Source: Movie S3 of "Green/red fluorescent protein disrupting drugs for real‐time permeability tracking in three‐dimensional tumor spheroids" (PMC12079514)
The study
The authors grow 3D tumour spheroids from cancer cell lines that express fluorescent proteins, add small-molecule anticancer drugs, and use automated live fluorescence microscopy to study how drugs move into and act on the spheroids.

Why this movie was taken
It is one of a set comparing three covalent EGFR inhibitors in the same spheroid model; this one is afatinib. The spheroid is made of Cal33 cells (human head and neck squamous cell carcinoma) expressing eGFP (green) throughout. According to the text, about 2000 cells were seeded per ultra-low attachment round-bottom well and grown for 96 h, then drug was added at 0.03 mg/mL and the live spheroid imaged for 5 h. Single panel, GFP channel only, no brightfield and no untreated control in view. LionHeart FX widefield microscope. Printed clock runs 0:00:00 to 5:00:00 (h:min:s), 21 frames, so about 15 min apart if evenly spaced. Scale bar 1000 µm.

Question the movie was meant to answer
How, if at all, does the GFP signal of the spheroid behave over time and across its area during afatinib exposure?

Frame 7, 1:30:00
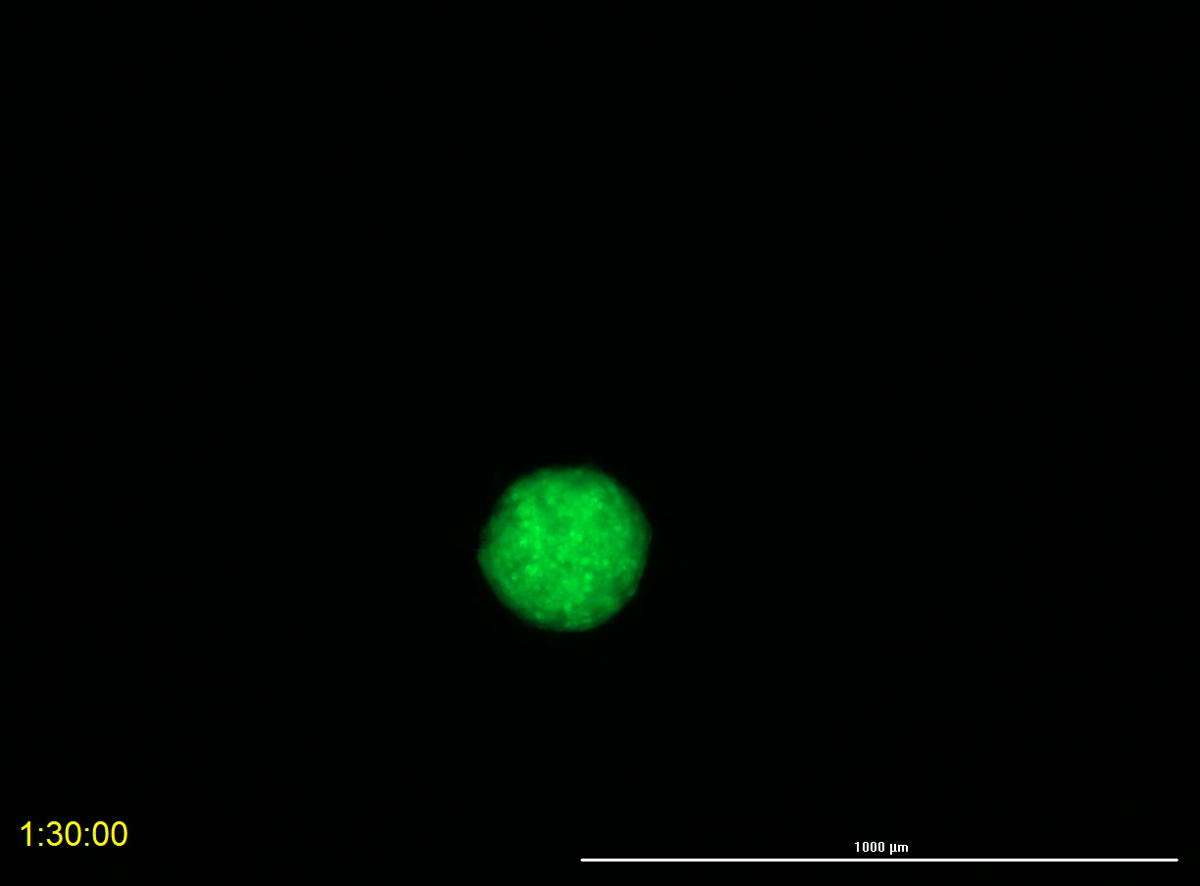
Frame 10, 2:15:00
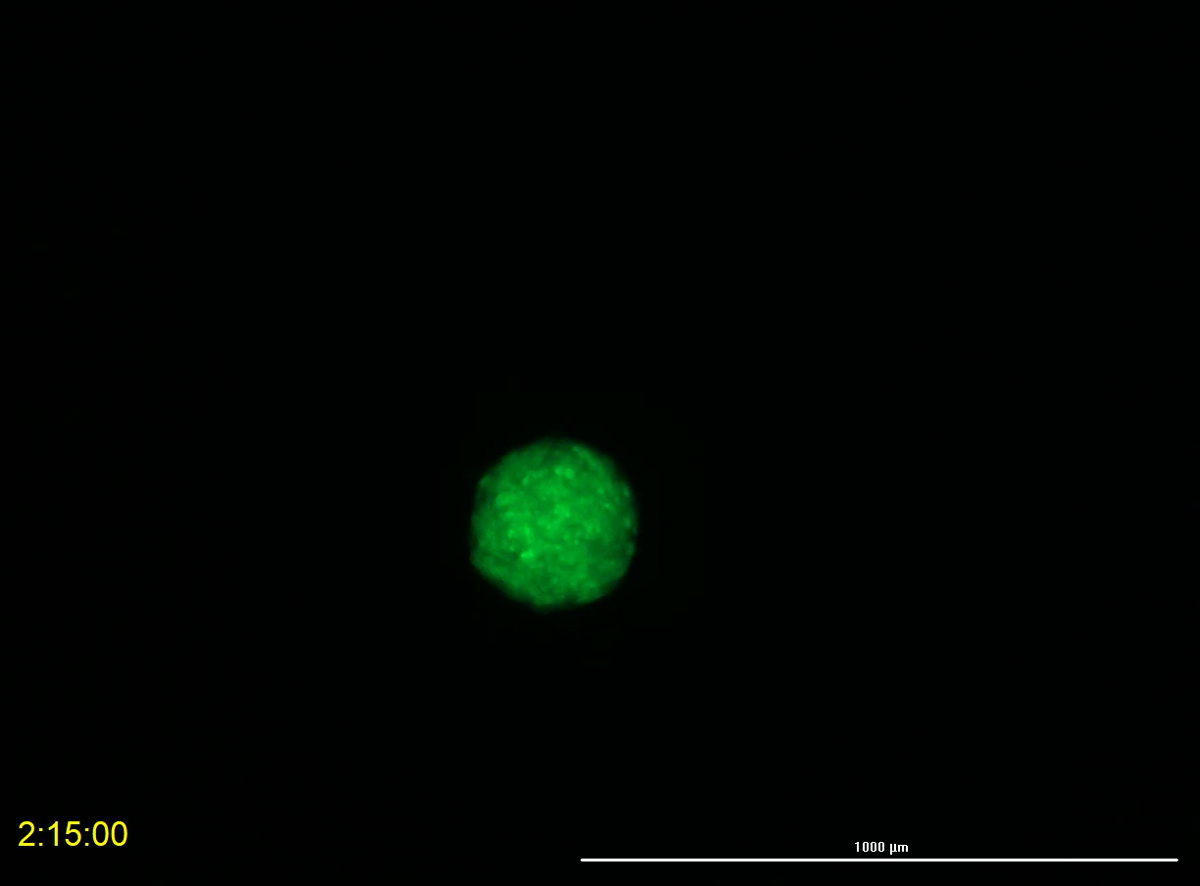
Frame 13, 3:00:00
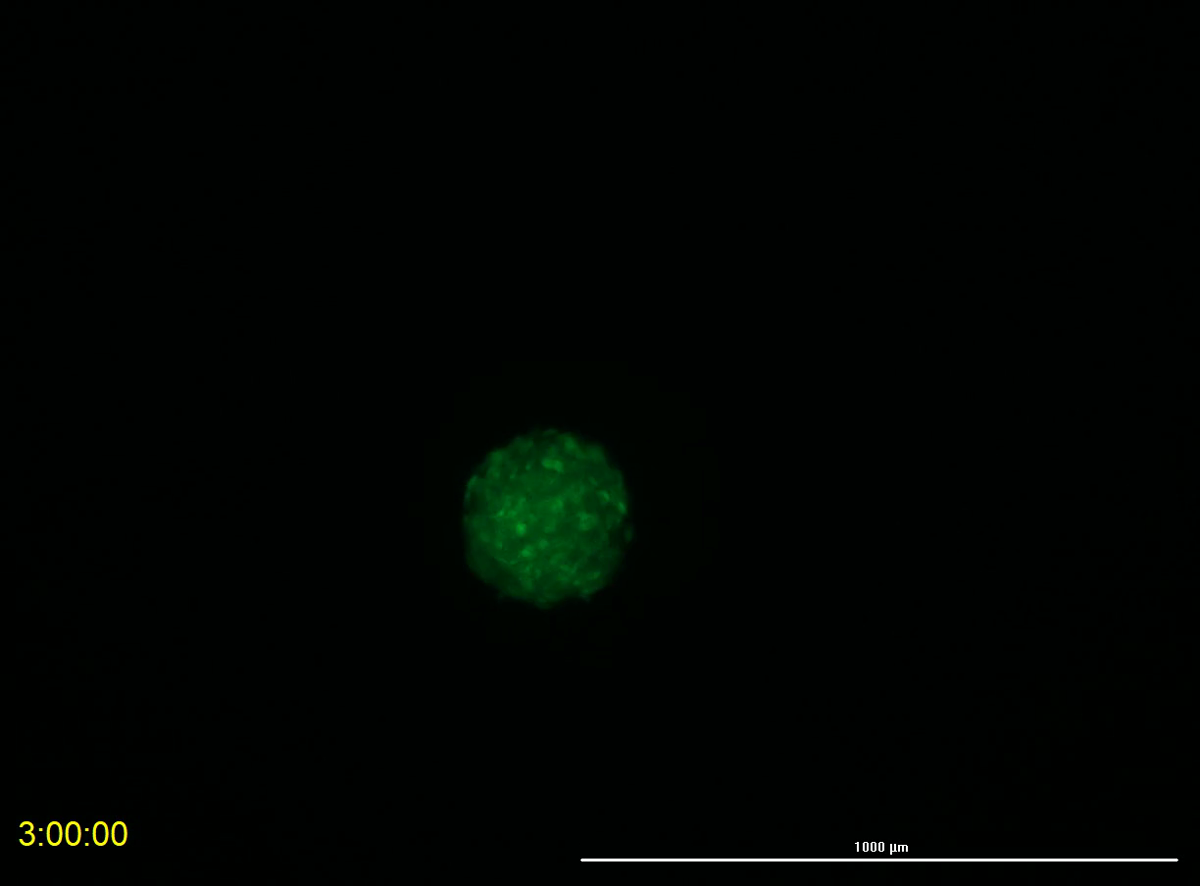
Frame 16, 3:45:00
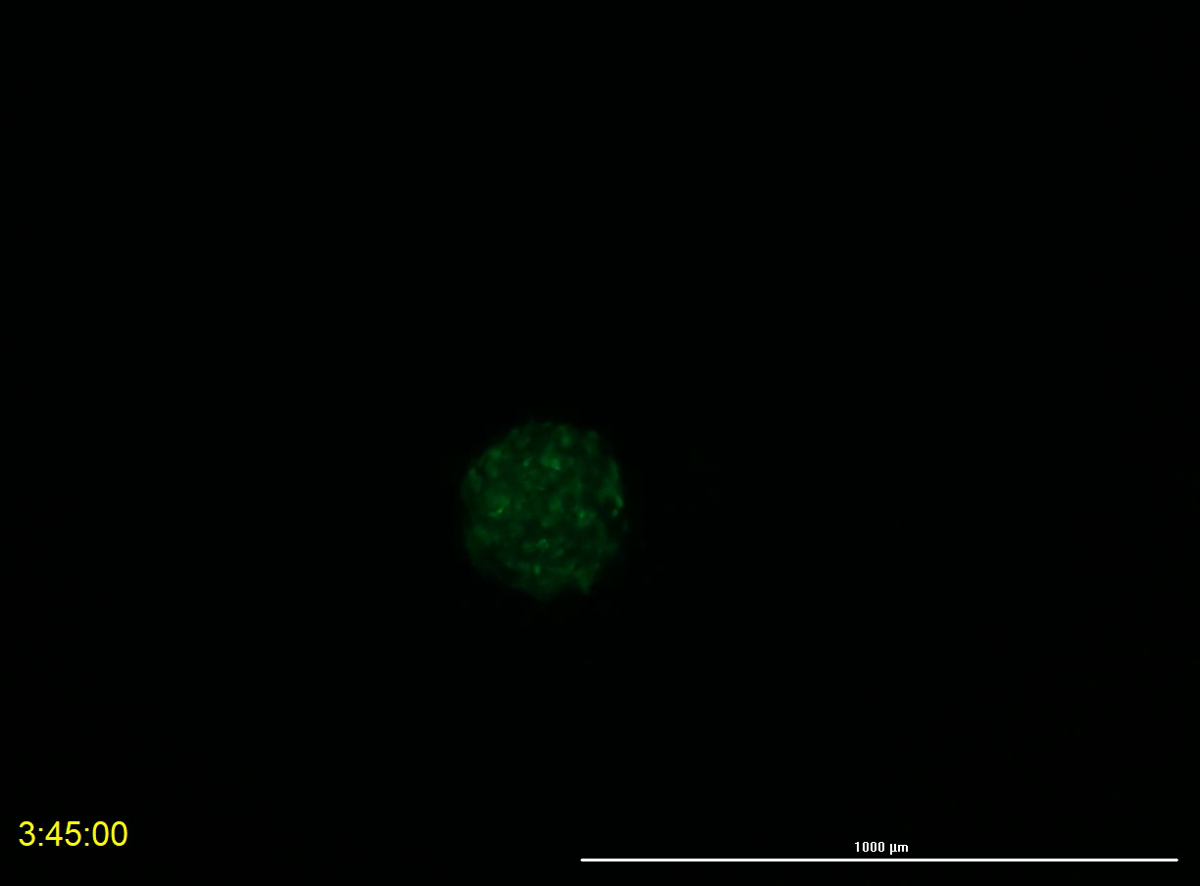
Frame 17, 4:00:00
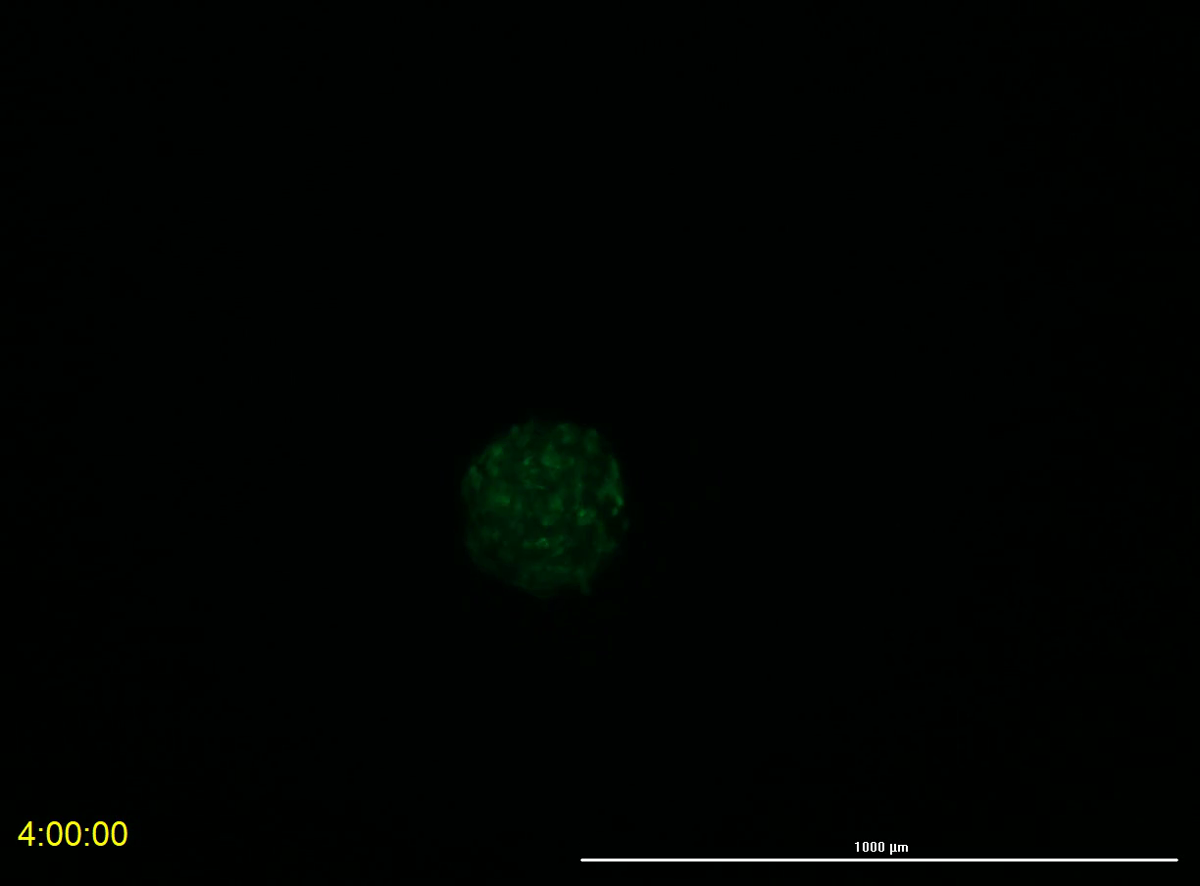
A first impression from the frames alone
Middle and rim lose eGFP together, with no inward front, unlike the companion neratinib spheroid. Seen: middle and rim reach 0.39 and 0.42 of their 1:30 level at 3:00, and dimming is patchy rather than layered. My earlier measurement of the neratinib companion showed the rim halved at 0:45-1:00 with the centre nearly unchanged. Inference: afatinib may spread through the body faster than it injures cells, so cell tolerance sets the timing, whereas neratinib injures outer cells before it reaches the core. Similar drug class, different spatial mode of action. Widefield summing through depth hides a weak front.

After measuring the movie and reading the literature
Afatinib dims the whole spheroid nearly at once
In one tumour spheroid given afatinib, middle and edge lose green fluorescence almost together after about two hours of delay, while in one given the related drug neratinib the loss sweeps inward; the paper already plots this contrast, and why it happens remains untested.

What could not be tested comes first: nobody here maps the drug, stains dead cells, sections the spheroid or varies its size. Arrival of drug and cause of GFP loss are therefore inferred.

What is seen is clear, in one spheroid per drug. Under afatinib the green signal holds for almost two hours and then falls at all radii. Half is lost at 2.83 h in the centre and 2.80 h at the rim, with rings between at 2.70-2.80 h; at 3:00 the levels are 0.40 and 0.42. Loss is patchy and the patches persist. Under neratinib the same measurement gives 1.04 h at the rim and 2.47 h at the centre, with timing tied to radius (r = -0.97, against 0.06 for afatinib). In the afatinib co-culture, the one other afatinib spheroid, the red cells also fade without an inward front.

Afatinib is not perfectly uniform. In all four quadrants the inner part is later than the outer, by 0.02-0.16 h. Fits that allow for projection put the surface-to-centre lag at 0.2-0.45 h, or 0.73 h if only a thin near layer is seen; neratinib's is 2-2.7 h under the better-fitting optics. 'No inward front' should be read as 'at most a weak one'.

The reader proposed that afatinib spreads faster than it injures cells. The paper's Cal33 monolayers support a slow local step: with no depth to cross, afatinib still reaches half only near 4.5 h, while neratinib is at 40% by 0.5 h. Yet several results go against a simple version. Afatinib is faster in spheroid than in monolayer in both Cal33 and 3T3, and in 3T3 spheroids the order of afatinib and neratinib reverses. A Hoechst experiment disagrees with the monolayer curve. The co-culture's fibroblast core stays green after the red cells fade, leaving room for poor core delivery. Swelling begins with the dimming, so a spheroid-wide loss of integrity is a live rival; however, neratinib opens spheroids more and still shows a front. 'Tolerance' is thus one possible name for an unidentified slow step.

The contrast itself is in the source. Figure 4b plots the radial profiles with two spheroids per drug and the text describes neratinib's shrinking ring. Afatinib's near-simultaneous loss is plotted without comment, and its slowness is called slower penetration. The closest outside paper I opened shows one dye trapped at a spheroid's rim while another spreads. What is left is a caution for this assay in Cal33: late loss need not mean late arrival.

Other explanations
1. Larger inward front hidden by widefield light: about 15%. For: with a thin near layer a 1 h lag fits S3 as well as the best (rms 0.0235 vs 0.0232). Against: those optics fit neratinib poorly; summed or mid-plane light makes 1 h clearly worse (0.033 and 0.049 vs 0.023).
2. Whole-spheroid change at about 2 h (swelling, loss of integrity, GFP leak): about 20%. For: radius rises 83.5 to 88 px with dimming; FITC-dextran entry in FaDu spheroids is mildly raised by afatinib (Fig 3e,f). Against: neratinib swells too and opens spheroids more (Fig 3f), yet keeps a front; GFP leak not measured. 
3. Uneven drug binding or uptake only under neratinib, with no difference in speed of action: about 5%; binding and speed cannot be separated by these movies.
4. Bleaching, focus or display: under 3%. Untreated and DMSO spheroids stay bright to 300 min (Fig 4a; 4c for untreated).
5. More light scattering in dying tissue: about 2% as main cause, given a tenfold loss with speckles still in focus.

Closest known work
PMC12079514 (source, opened): same spheroids and radial plots; differs only in reading the time course as penetration. Nearest outside paper opened, in passages: PMC2394330, confocal of MCF7 spheroids, where calcein-AM stays in outer layers, ascribed to rapid cleavage and trapping, while BODIPY-taxol spreads with time. Same principle of fast local consumption giving a rim pattern; differs in measuring dyes and not drug effect. PMC10966163 (not opened, search result only): Raman perfusion times in spheroids. PMC8188192 (not opened, search result only): size array of spheroids. Left as new: only the caution that late GFP loss under afatinib need not mean late arrival, and the estimate of a small lag.

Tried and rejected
Fixed-radius rings made the outermost ring seem to lag in S3; scaling to the brightfield radius removed this, so swelling caused it. GFP-threshold masks drift in size as the edge dims; replaced. Brightfield darkening as a separate injury marker was uninformative under the green overlay. First simulation used fixed values; replaced by fits to both movies, which gave a small positive afatinib lag where I had first said there was no trend. S8 RFP: outer ring keeps more at mid times (0.57 vs 0.37-0.43 at 2:49), later slightly less (0.13 vs 0.23 in the centre at the end); no rim-first front. Its frame spacing and focus vary in the first frames. The single-step monolayer-to-spheroid argument is weakened by 3T3 data. Searches 21, 22, 24-27, 34 gave no direct precedent for this two-drug contrast.

